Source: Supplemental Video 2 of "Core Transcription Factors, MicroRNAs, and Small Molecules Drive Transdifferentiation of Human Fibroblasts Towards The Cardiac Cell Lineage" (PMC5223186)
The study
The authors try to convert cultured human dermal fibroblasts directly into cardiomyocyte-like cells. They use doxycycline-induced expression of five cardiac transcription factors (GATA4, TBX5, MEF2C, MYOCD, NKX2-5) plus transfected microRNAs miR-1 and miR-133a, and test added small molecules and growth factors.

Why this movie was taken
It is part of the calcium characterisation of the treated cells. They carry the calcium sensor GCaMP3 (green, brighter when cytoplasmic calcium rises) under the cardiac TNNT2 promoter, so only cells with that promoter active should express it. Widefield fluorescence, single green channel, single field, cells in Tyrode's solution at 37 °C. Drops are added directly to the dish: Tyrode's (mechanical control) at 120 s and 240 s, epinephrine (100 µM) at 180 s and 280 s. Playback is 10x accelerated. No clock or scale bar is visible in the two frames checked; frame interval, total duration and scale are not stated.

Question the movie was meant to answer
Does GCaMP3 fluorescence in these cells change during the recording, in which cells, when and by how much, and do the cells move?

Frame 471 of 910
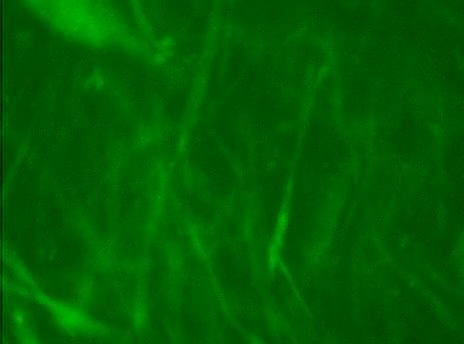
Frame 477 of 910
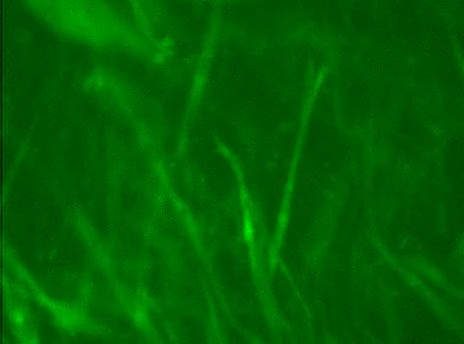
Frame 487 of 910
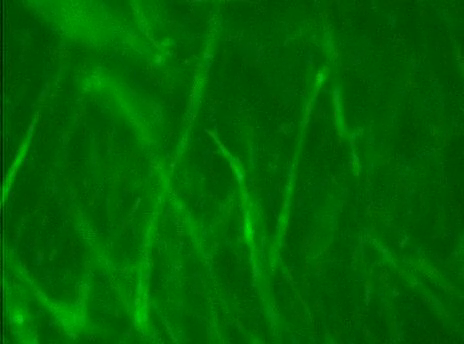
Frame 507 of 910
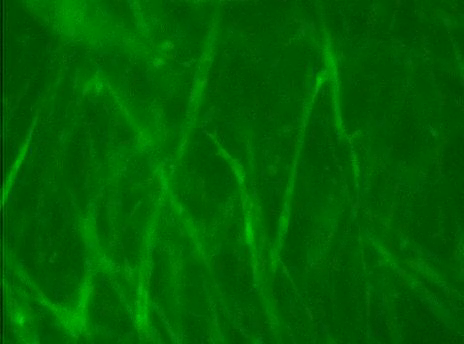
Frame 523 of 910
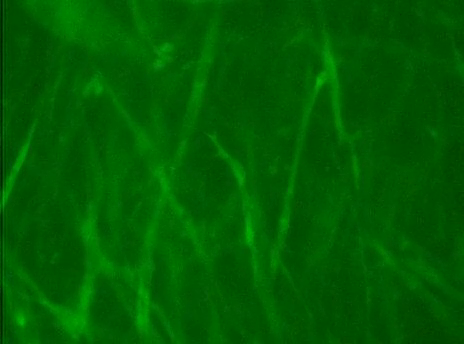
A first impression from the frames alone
Cells are recruited in roughly the same order in both rounds, but the second sequence is stretched about three- to fourfold. Seen: in the first round the broad cell near the clump, the lower-left spindle and the slender cell lead (about 467-471). The central spindle and diagonal cell follow (about 477-487), and the left-edge cell comes later (about 487). In the second round the slender cell (about 637), broad cell (by 647) and lower-left spindle lead again. The diagonal cell (about 675), central spindle (about 689) and left-edge cell (about 711) follow. Roughly 20 frames of recruitment become roughly 75, and the wave inside the slender cell slows from about 8 to 22 frames. Order is not perfect: the slender cell overtakes the broad cell, and the long cell above the centre moves later. Inference: each cell may have a fixed sensitivity (receptor number, store load, IP3 threshold), so a weaker drive reads out the same ranking more slowly. A common slowing of recruitment between cells and spread within a cell would point to one shared variable, such as a lower IP3 level. Known: in other cells weaker agonist lengthens the latency to calcium release.

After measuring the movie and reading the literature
Cells re-fire in similar order, more slowly
In one field of reprogrammed human skin cells, nine measured areas that flashed with calcium after adrenaline flashed again 67-90 seconds later, the early ones mostly early again but spread over about five times as long, and eight of the nine did so before the stated time of the second adrenaline drop.

What cannot be tested comes first: this is one field, the other movie shows essentially one unstimulated cell, and no control separates residual epinephrine from the effect of a drop.

Two rounds of calcium rises are present. In nine measured regions the half-maximum onsets correlate (Spearman 0.77, exact one-sided p=0.011; 29 of 36 pairs keep their order). The correlation is modest. At 20-30% of peak it falls to 0.45-0.52 (p 0.08-0.11), possibly because of the drop flash. Within the six early regions it is not significant, and dropping possible duplicates gives p=0.052. The long cell falls from fourth to eighth. The sequence widens from 13.8 to 68.5 frames, about five-fold at every threshold. The slender cell's wave slows from 4 to 22 frames, but others change by roughly two- to ten-fold and one reverses. A single shared slowing factor is not supported.

The second round is not simply a weaker answer to the second epinephrine. Disturbances occur at frames 307, 461-465, 601-613 and 757. No sequence is detectable before or just after the 611 disturbance; the first region rises at 637, about ten seconds later, and eight of nine regions rise before the stated 280 s. The strong disturbance at 757, about 303 s and visible in Fig 5D, best fits the second epinephrine, though this is inferred. No prompt field-wide response follows it. I first counted zero rising pixels, but that baseline was still raised; a resting baseline finds weak late rises in 0.86% of pixels, mainly beside the broad cell and in the central spindle.

My preferred account, at about 55%, is re-firing in epinephrine that was not washed out, perhaps prompted by the Tyrode's drop. Intervals are 67-90 s. A purely mechanical response of primed cells remains a serious rival: the first Tyrode's drop gave only small rises, but on cells not yet primed. Store depletion, IP3 and receptors were not measured. A plane across the field explains little of the order; relay between neighbours is untested.

The paper plots the second rise but treats the cells as synchronized. Its three example cells appear to be late ones, peaking near the 280 s label. The nearest paper I opened shows partly conserved first responders in islets, and lengthening intervals are known in HEK cells. What remains new is small: a loosely ordered, stretched second round in this cell type, seen once, in nine regions, of which 37% of first-round pixels overall took part.

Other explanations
1. Mechanical or mixing response to the second Tyrode's drop in primed cells, about 25%. FOR: 10 s delay, nothing detectable before the drop. AGAINST: the first Tyrode's drop gave only small rises (0.5% of pixels >8 levels vs 9.7%; region rises 1.9-5.0 levels) and the 757 disturbance gave no prompt field-wide rise. Untested: the first drop acted on unprimed cells, so it is not a clean control. Not separable from the best account with one movie.
2. Weaker second epinephrine response, fixed sensitivity ranking, one shared slow variable (first reader), about 10%. FOR: order correlation, five-fold spread. AGAINST: 8 of 9 regions precede the stated drop; slowing within cells runs from about 2-fold to 10-fold with one reversal. Requires the labels to be wrong (epinephrine at 611).
3. Position: straight front across the field, about 3%. AGAINST: a plane explains 7% and 13% of onset variance (95% null 62%); residuals still correlate (Pearson 0.90). A curved or local front was not tested.
4. Relay between neighbours, about 7% for the whole order. FOR: a broad cell at (270,58) rises at 669, about 12 frames after the adjoining slender tip. AGAINST: distant regions interleave. Not tested by perturbation.
The order correlation itself could be chance (about 15%): p=0.011 at half maximum but about 0.1 at low thresholds, with regions chosen because they were visible. An imaging artefact does not explain the second round; splicing between clips could alter delays from a drop but not the spread inside 617-745.

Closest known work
Nearest opened: PMC9506623. Islet beta cells given glucose twice: first responders tend to stay early and in the same place, although response times did not correlate across all cells. Same: early rank partly kept across two rounds. Differs: coupled islet, true restimulation, no stretched second round. PMC10754692 (opened): intervals lengthen in stimulated HEK cells with wide cell variability; supports the mechanism, does not test order between cells. PMC5830429 (opened): HEK cell response strength is reproducible and damps over repeats; strength, not order. PMC5646906 (opened): HEK293T spikes under constant carbachol follow no particular order; speaks against a general rule. PMC6180170 (opened): hepatocyte waves ordered by gradient and coupling; spatial order, unlike here. PMC3935923 (opened in part): TNNT2-GCaMP5 reporter in reprogrammed mouse fibroblasts, 10 s movies for counting flashing cells; passages read contain no order or epinephrine timing. Left as new: only this system and this one loosely ordered, stretched second round. Searches covered titles and abstracts of open papers only.

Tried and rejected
Plane fit for drop position. Amplitude as predictor of round-2 time (rho -0.05 and 0.07). One shared stretch factor within and between cells. Prompt field-wide response after 757 (none); my stronger claim that nothing follows 757 is withdrawn after a check. Low-threshold onsets do not give a significant rank correlation; reported, not discarded. Focus, drift and repeated frames. Video 1 as a repeat. A search for timing studies in this system found none.

